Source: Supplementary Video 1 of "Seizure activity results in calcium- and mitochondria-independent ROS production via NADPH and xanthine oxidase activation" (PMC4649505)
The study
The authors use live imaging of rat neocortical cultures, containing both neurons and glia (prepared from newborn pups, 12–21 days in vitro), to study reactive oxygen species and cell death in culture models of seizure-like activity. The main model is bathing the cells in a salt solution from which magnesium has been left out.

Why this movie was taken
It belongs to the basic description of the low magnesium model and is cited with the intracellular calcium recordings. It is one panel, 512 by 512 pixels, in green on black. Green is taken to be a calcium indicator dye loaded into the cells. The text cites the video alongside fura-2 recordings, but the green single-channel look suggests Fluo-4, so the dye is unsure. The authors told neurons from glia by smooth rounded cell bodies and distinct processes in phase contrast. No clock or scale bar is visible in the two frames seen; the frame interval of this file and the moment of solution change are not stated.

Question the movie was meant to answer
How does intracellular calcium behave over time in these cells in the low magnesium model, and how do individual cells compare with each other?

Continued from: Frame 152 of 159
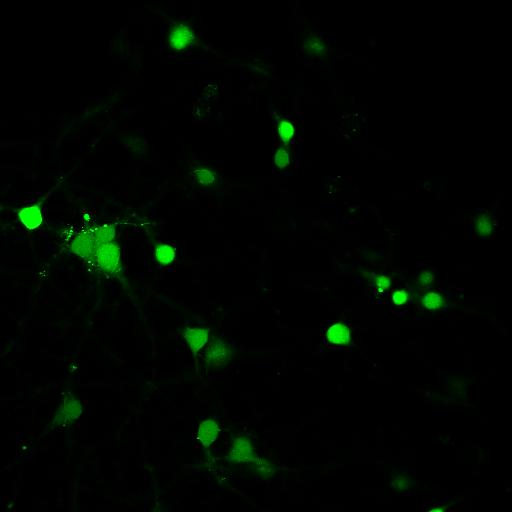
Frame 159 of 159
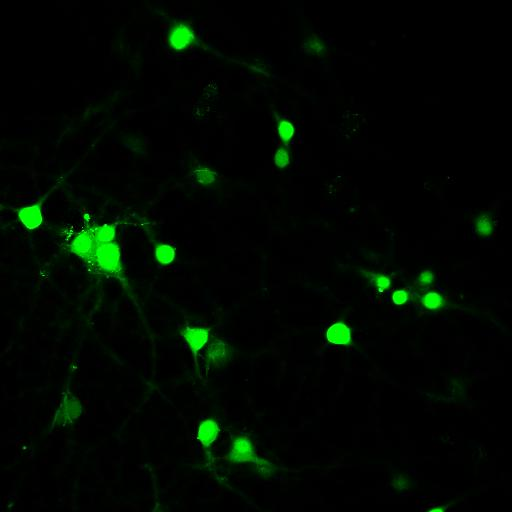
The network fires two more near-global bursts in quick succession and is still active when the movie ends. A volley starts partway through frame 153: the triangular, polygonal and lower neurons are caught rising, while the overlapping somata, pear-shaped neuron and rounded cluster, recorded earlier in the same image, are still falling. By 154 these have filled too. The boundary runs level across the whole field, so the apparent two stages come from when each cell was recorded, and no local starting point can be inferred. Cells clear through 155-156, and another volley begins early in 157, just after the pear-shaped neuron was recorded, so that neuron appears to refill only at 158. At 159 most neurons are still loaded. Large bursts now recur every three or four frames, against about thirty at first.

Across the movie, calcium therefore rises in recurrent, largely shared bursts, with cells differing in recovery. Most neurons repeatedly shed the bulk of each load, but their low points have climbed above the starting signal, so recovery is only partial. The left-edge neuron remains near saturation. The smooth lower-left soma drifts up slowly without pulses, and the initially bright, textured cell has faded to less than half of its starting signal and never bursts.

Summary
Neurons in this culture, probably joined by recurrent excitatory synapses, repeatedly load calcium together and then clear most of it. Timing is in frames only. Activity is nearly absent until frame 32, three or four frames after a brief focus jump that sweeps debris away and may mark the solution change. Near-global bursts come at 37-41, 71-76, 79-89 (with several reloads), 107-111, 114-118, 121-125 (two volleys), 150-151, 153-155 and 157-159, with partial events around 34-36, 48-49, 62, 67-68, 98-99, 105-106, 127-132, 137 and 144-148. Dendrites brighten with somata, which fits depolarization opening calcium channels and NMDA receptors. In rat cortical cultures in low magnesium, blocking NMDA or AMPA receptors, sodium channels or L-type calcium channels reduces or suppresses such oscillations (PMC3885603). Extrusion and uptake then remove calcium, but the movie cannot separate them. Bursts become more frequent and clearance less complete.

The textured cell called probably glial at some points is the cell that began brightest and looked neuron-like, so its identity is open.

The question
Calcium in most neuron-like cells rises in recurrent, largely synchronized pulses on a floor that also rises. Before the first burst the somata are dim and steady; in the lulls at 97-104 and 138-143 most bursting neurons remain about one and a half to four times brighter, while cells that never burst change much less or fade. Cells differ. Some led or followed by a frame in the first two bursts, and the order changed. The left-edge, polygonal, pear-shaped and one upper-pair neuron clear slowly (77, 91, 112). The lower neurons' apparent early or out-of-step timing is mostly not biological: images are recorded from top to bottom, so a shared volley reaches lower cells in one frame and upper cells in the next (81-82, 114-115, 153-154). The initially bright cell and the smooth lower-left soma do not join. Saturation, small focus changes, a single-wavelength dye and unstated timing prevent comparison of true amplitudes or resting levels, and no magnesium control is shown.

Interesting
1. The floor rises in nearly all bursting neurons, most in the left-edge neuron, which fell to its lowest between-burst level by frame 66, then stays near saturation from 71, dimming only slightly near 142. Persistent firing or failing clearance could explain this. In hippocampal cultures, calcium stays raised after hours in low magnesium (PMC6005175). The plateau is clear; its cause is not. Patch recording with a ratiometric low-affinity dye, followed by a death marker, would test whether it predicts vulnerability.

2. Round, probably nuclear regions become brighter than the cytosol when a neuron loads (42, 77, 112) and lose contrast as calcium falls. In the triangular neuron the core is about twice as bright as the cytosol both in filling (35, 62, 70) and emptying (77, 111). This favours strong nuclear dye signal that follows cell calcium over slow drainage, in line with free passage of calcium through the nuclear envelope in hippocampal neurons (PMC1950097). Nucleus- and cytosol-targeted indicators would decide.

3. The initially brightest cell fades by frame 21, keeps fading to less than half and never bursts, although it touches the triangular neuron, which does. It may be glia, a disconnected neuron, or an injured cell that leaked dye; a slow focus change adds to its late fading. I am confident it does not join, but unsure why. Staining afterwards for MAP2 and GFAP, with glutamate and viability tests, would separate these.

